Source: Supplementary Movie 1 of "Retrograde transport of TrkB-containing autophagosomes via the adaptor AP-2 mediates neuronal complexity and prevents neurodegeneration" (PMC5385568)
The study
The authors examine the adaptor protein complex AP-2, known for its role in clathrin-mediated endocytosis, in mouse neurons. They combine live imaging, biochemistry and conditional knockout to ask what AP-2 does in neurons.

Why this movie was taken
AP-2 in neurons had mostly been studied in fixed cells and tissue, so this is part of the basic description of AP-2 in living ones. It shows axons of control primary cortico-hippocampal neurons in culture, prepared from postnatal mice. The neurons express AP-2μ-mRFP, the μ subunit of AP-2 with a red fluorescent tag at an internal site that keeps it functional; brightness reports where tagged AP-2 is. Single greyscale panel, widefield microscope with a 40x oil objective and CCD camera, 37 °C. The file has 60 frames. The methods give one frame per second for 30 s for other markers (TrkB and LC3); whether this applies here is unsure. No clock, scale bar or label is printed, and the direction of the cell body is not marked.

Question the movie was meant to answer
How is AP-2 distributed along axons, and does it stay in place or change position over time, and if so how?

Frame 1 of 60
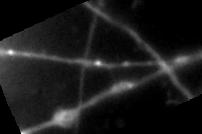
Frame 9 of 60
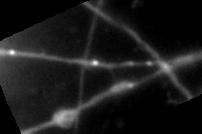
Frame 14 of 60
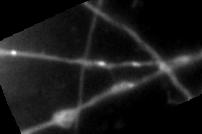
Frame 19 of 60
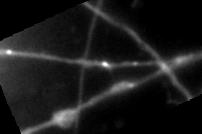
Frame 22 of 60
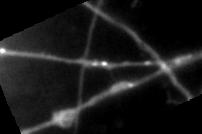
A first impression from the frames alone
The 'crossing' may be a branch point, or the start of a two-axon bundle, where AP-2 carriers are sorted into two arms. Seen: the slender and varicose axons both run into the meeting point, but only one broad process is visible on the far side, apart from the third axon that cuts across. Carriers approaching along this process continue onto the slender axon (frames 4-9 and 26-34), and a punctum leaves the meeting point along the varicose axon (frames 30-36). The notes treat these as separate crossing axons. Inference: this could be one branching axon or two axons bundled beyond the point. It matters for direction. In a branch that diverges away from the soma, trunk-to-branch movement would be anterograde, opposite to the dynein-driven return the notes suggest. Two bundled axons would leave direction open. If it is one cell, the dim punctum that returned to the meeting point by frame 23 could be the one that exits on the other arm at frame 30, which would be branch switching.

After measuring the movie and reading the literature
Fork of AP-2 tracks: bundle or branch unresolved
In this one movie, one glowing AP-2 spot goes from a broad nerve fibre into one thin arm and one goes into another, but the suspected branch-switching spot is really two different spots, and two axons lying together explain the scene somewhat better than a true branch.

The question was whether the meeting of two axons is a fork in one cell, where AP-2 carriers are sorted, or two axons lying together. No membrane marker exists, so this file cannot settle it. It is one junction in one movie, with two clear carriers.

What is seen: two arms run into one broad process, 8.5-9.5 px wide against about 5 and 7 for the arms, with a third axon crossing. One bright carrier passes from the broad process to the slender arm in frames 25-43. One dimmer carrier comes in during frames 1-8, parks at the lower edge of the junction from about frame 9, and leaves on the varicose arm in frames 28-33. The early slender-arm punctum cannot be traced from the broad process.

Branch switching did not happen, barring an unseen swap. The dim punctum returning along the slender arm arrives while the parked one is still there, and two spots fit better than one in all seven frames 23-29, but not clearly before its arrival.

The two carriers also lie on opposite sides of the broad process: the slender-bound one above its axis, the varicose-bound one below. This favours two axons side by side, at about 60%. Several results weaken it. The offsets are smaller than the spot width. A third carrier in the lower lane enters neither arm, and fitted in the same frames as the bright one it is close to the axis. The lower shaft edge itself moves by up to about 1.3 px. Further out, the static profile looks like one dominant ridge with a weak shoulder, and the two-ridge test also improves a control shaft, so it cannot decide. A true branch stays at about 35%.

Direction is given for one arm by the paper. Supplementary Fig. 1a shows the slender neurite meeting the bright soma beside this field, and the Fig. 1b kymograph is labelled towards the soma. Movement into the slender arm is therefore retrograde, as the authors state. The varicose arm bypasses that soma, so its polarity is unknown.

None of the three other movies has such a junction. The paper does not discuss the meeting point in any passage found. Carriers turning and pausing at a proven branch point are known in a worm neuron. If this were a branch, a single carrier would have moved soma-ward and then into a sister branch; I give that 25%. Cause and mechanism are untested. The main use is caution: a fainter track beside the bright carrier in Fig. 1b may come from the other arm (inference).

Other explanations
1. True branch point of one axon, about 0.35. For: one strongly labelled soma in the overview; the broad process looks like a single dominant ridge beyond x=180; no gap is resolved; laterally separate microtubule bundles in one trunk would also give lanes. Against: lane matches destination for 2 of 2 committed carriers; D is blurrier in the process than on the arm; no carrier seen passing between the arms. The first reader's worry that stem-to-slender movement is anterograde is contradicted by the overview, unless the slender neurite only passes by that soma.
2. Dim returner exits on the varicose arm (branch switching), about 0.03. Against: both spots visible together in 7 of 7 frames 23-29. Only an unseen swap would rescue it.
3. Drift, compression or illumination artefact behind the two tracks, <0.03: tracks are many pixels long, drift <=0.55 px. It does limit widths and offsets.
4. D sat on the crossing third axon while parked, about 0.05: all processes overlap there, but entry from the process and exit to the varicose arm are continuous.
Rivals 2-4 concern carrier identity and are not exclusive of the bundle or branch readings.

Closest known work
Nearest opened: PMC11234195 (opened in part), C. elegans PLM axon branch point, synaptic vesicle carriers scored as turning, pausing or straight, with a paused cluster and retrograde arrivals. Same: carriers arrive, pause and leave at a branch point. Differs: a proven branch, other cargo, worm. What would be left as new: an AP-2 carrier doing this in a mouse axon, only if this is a branch, and on one carrier.
PMC5385568 (source, opened): same field, soma direction, retrograde AP-2 carriers; no analysis of the junction.
PMC12772503 (opened in part): introduction says dense core vesicles circulate through the axonal arbor (citing Wong 2012, Bharat 2017). Differs: cargo; junction not examined in the passages read.
PMC5427517, PMC11455771, PMC9768381 (not opened, search openings only): retrograde signalling endosomes or autophagosomes.
10 searches found no AP-2 or autophagosome branch choice; a limited search.

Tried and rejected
Shaft width and brightness, bundle against trunk: undecided. One- against two-ridge static profile: improves in the broad process but also in the varicose control, and yields a weak shoulder rather than two equal ridges. Same-frame A/B fit: sign agrees in 5 of 5 frames, B close to the axis, last two fits poor. Shaft shift: upper edge stable to 0.8 px, lower edge not. Brightness matching of D and G: too similar, so position continuity was used. Spot C (frames 19-23) peaks on the upper side (189,56) but its fit merges with B; not used. With the frame 50-60 background, D looks wide on the varicose arm (5.9-10.8 px), against the focus argument; a new junction spot by then probably spoils that background. With the frame 36-43 background, 1 of 10 B offsets changes sign, in a failed fit. G's late fate could not be followed.

